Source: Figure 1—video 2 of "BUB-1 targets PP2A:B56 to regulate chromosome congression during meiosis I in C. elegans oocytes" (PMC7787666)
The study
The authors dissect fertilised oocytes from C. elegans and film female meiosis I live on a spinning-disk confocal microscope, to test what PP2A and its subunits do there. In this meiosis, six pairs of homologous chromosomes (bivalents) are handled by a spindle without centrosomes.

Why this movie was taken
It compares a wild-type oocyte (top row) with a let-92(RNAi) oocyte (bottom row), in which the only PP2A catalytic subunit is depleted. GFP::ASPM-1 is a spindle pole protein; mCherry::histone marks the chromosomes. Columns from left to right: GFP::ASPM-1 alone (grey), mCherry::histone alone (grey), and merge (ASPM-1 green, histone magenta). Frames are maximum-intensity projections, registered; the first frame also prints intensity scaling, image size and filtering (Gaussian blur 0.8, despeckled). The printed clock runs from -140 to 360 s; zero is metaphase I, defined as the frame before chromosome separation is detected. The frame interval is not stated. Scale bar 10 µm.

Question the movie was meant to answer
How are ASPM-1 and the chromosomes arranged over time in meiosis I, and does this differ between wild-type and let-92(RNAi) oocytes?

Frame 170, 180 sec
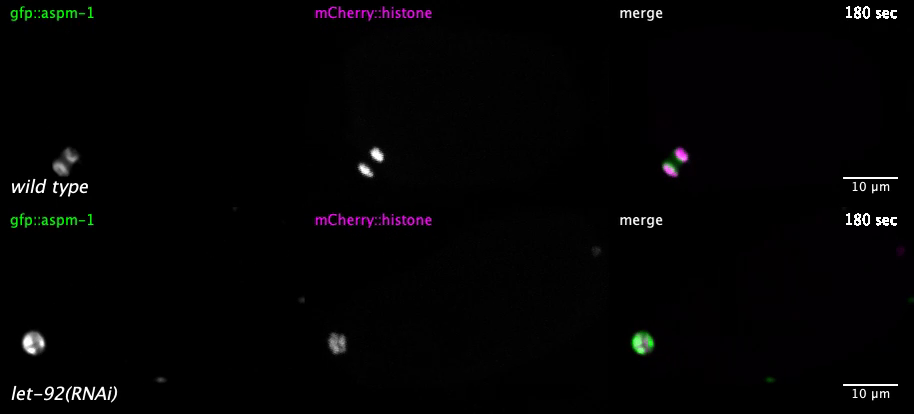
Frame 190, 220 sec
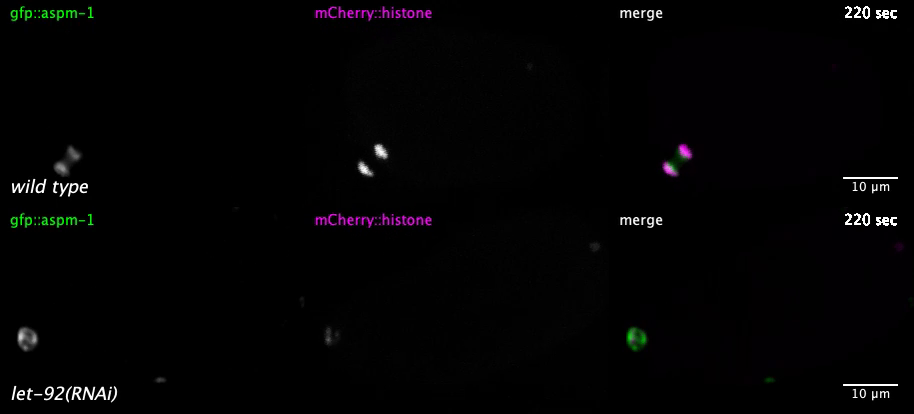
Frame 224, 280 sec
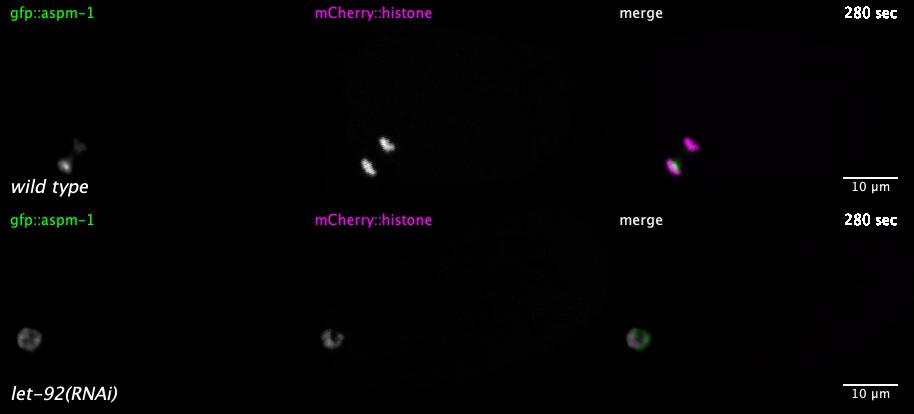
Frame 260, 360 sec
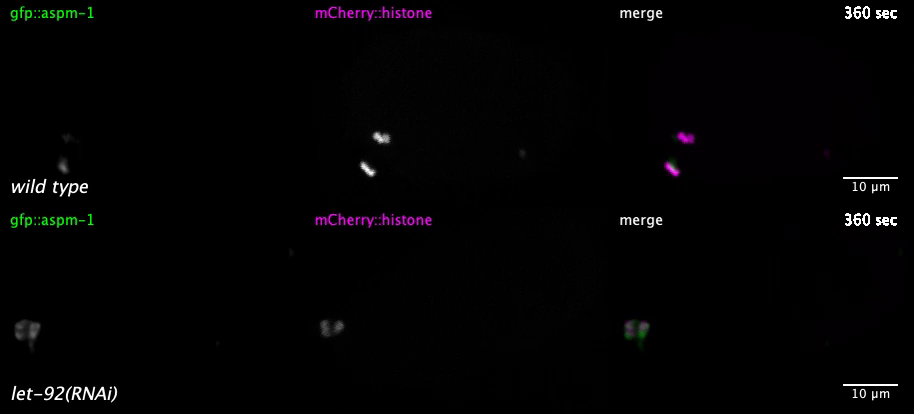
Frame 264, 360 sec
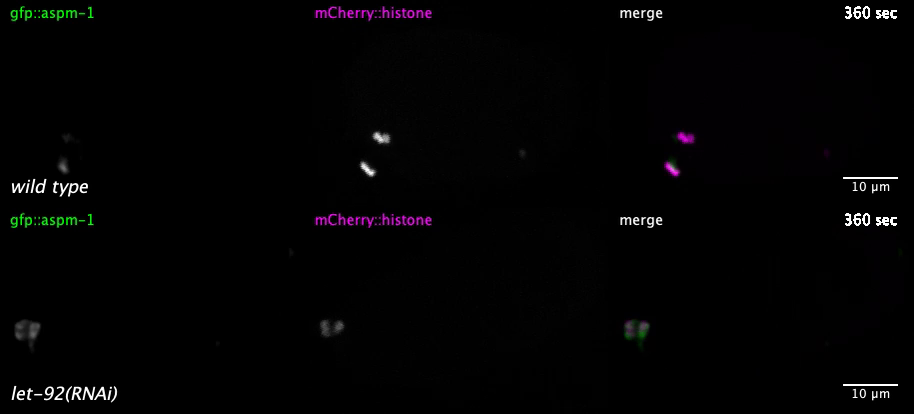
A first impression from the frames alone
Chromosome cluster hollows into an open ring or horseshoe while wild-type homologues are in late separation. Seen: a compact rosette at 100-160 s becomes, from 200 s and clearly from 240 s, a horseshoe with a dark centre that persists to 340 s. On the shared clock, this overlaps fast late separation in wild type. Inference: chromosomes may be pushed radially outward by microtubules between them, an anaphase-B-like push without an axis, which would spread chromosomes without dividing them into two sets. It raises the question of whether bivalents have already lost cohesion inside the ring. Alternatives are a rosette always hollow but viewed from another angle, or a mid-chromosome void exposed by depth changes around 220 s.

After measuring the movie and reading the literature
PP2A-depleted oocyte chromosomes open around a gap
In one worm oocyte lacking the phosphatase PP2A, the collapsed chromosomes open into a lasting horseshoe around a dark gap when they should be separating, without the group widening; of three other such oocytes, one shows a similar lasting shape and two only brief or shallow rings.

What cannot be shown comes first. These movies are flat projections, one let-92(RNAi) oocyte per marker. They contain no 3D shape, force or cohesion measurement. The main prediction of outward pushing, that the cluster widens as it opens, came out against: its radius is 1.16 µm at 180 s and 1.21 µm at 300 s, growing only at 340-360 s.

What is seen: in the main oocyte lacking PP2A, chromosomes collapse into a compact cluster inside a ball of ASPM-1. The darkest point inside it is 0.50-0.63 of cluster brightness at 40-180 s, then 0.08-0.18 at 260-320 s, a clear horseshoe. The same index detects normal separation in wild type. Equally dark gaps exist before collapse, so this is a reopening. The oocyte also loses half its histone signal from 200 s, with a near blackout at 220 s, so depth loss probably contributes.

How general is it? A deep, lasting opening is present in 2 of 4 let-92 oocytes, this one and the CLS-2 one. The tubulin oocyte has a brief ring at 60-90 s, and the securin oocyte a shallow ring at one time point. The tubulin and CLS-2 rings occur without comparable signal loss.

What fills the gap? In the CLS-2 oocyte, CLS-2 is dimmer in gaps than on chromosomes during prometaphase (median 0.79; brighter than core chromosomes at 0 of 21 points) but enriched in early anaphase (1.53; 8 of 8), weakening later (1.41; 6 of 9). Wild-type CLS-2 shows the matching rise between plates. CLS-2 is the protein needed for central-spindle pushing in normal oocytes. Against this, tubulin in the gap is no higher in anaphase (1.21) than in prometaphase (1.31), and ASPM-1 was higher in the gap at 40-80 s before becoming lower.

My account is a disorganised anaphase around central-spindle-like material, about 50%. Passive packing or rotation is about 30%, depth loss alone about 15%, net radial pushing about 5%. Whether homologues have separated is untested, although securin falls on time.

The source paper pictures this. Figure 1C arrows a closed ring at 90 s as an apparent separation between chromosome masses, and its supplements show ring-like paa-1(RNAi) chromosomes and let-92 chromosomes around CLS-2. A microtubule ball followed by separation along several axes is known after klp-15/16 depletion. Left over are the measurements and the timing of CLS-2 entry in one oocyte. Many oocytes in 3D would decide it.

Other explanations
1. Passive packing or rotation, about 30%. For: constant radius; ring brief in 2 of 4 oocytes; equally dark gaps in prometaphase; the CLS-2 oocyte is never fully solid (void 0.32-0.38 at 40-120 s). Against: steady horseshoe for 260-320 s; CLS-2 enters the gap only around anaphase. Untested: no 3D view.
2. Focus or z-range loss as the sole cause in the main oocyte, about 15%; as a contributor, likely. For: histone halves from 200 s with a near blackout at 220 s, let-92 row only. Against: tubulin and CLS-2 rings without comparable loss; a notch remains at 240 s when signal partly recovers, though it is shallow (0.44). Simulated truncation changed a 1.2 µm shell's median void only from 0.32 to 0.23-0.29, but simulated clusters were not matched in radius of gyration, and a loose solid cluster (1.6 µm) also gave voids below 0.2 in 7-24% of runs, so the simulation does not settle it.
3. Radial anaphase-B-like push with net spreading, about 5%. Its prediction, widening during opening, came out against: 1.16 µm at 180 s, 1.21 at 300 s. Tubulin oocyte 1.31 to 1.42 then 1.25 µm is a brief rise only. Growth at 340-360 s may be dispersal towards meiosis II, as seen late in the securin and CLS-2 movies. Pushing against a rigid shell is not excluded.

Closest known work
Nearest: PMC7787666, the source (passages and figures opened). Same ring pictured and arrowed; it reads it as two masses separating. Left as new: measured void and radius, and CLS-2 moving into the gap in one let-92 oocyte.
PMC5614648, Mullen and Wignall 2017 (passages opened): klp-15/16(RNAi) microtubule ball, then anaphase bundles and several chromosome sets separating on different axes. Same apolar-ball, axis-less anaphase; differs in gene, in real separation, and no ring in what I read.
PMC5684144, Laband 2017 (passages opened): CLS-2-dependent central spindle pushing. Same proposed force; differs in having an axis.
PMC7571700, Schlientz and Bowerman 2020 (passages opened): cls-2 mutants, single ASPM-1 cluster, chromosomes in a small cluster. Same collapse; no ring in what I read.
PMC9632809 (passages opened): apolar spindles of cohesin mutants shrink without anaphase. No ring in what I read.
PMC4481507, Muscat 2015 (passages opened): monopolar anaphase moves chromosomes inward, and the authors argue against pushing.

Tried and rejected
Centre-to-rim ratio: clock 20 s late and centroid-dependent, dropped. Frame 195 (220 s): too dim. Tubulin enrichment in the gap as evidence: dropped, since prometaphase gives the same or more. Simulation of solid and shell clusters: not radius-matched, not decisive. Bleaching: rejected because the wild-type row stays bright. Codec repeats: only 20 s points counted. Counting 6 against 12 bodies: not attempted, lobes overlap. GFP gap ratios have a known bias, since GFP proteins may be excluded from chromatin; the prometaphase baseline in the same oocyte was used to control for it.

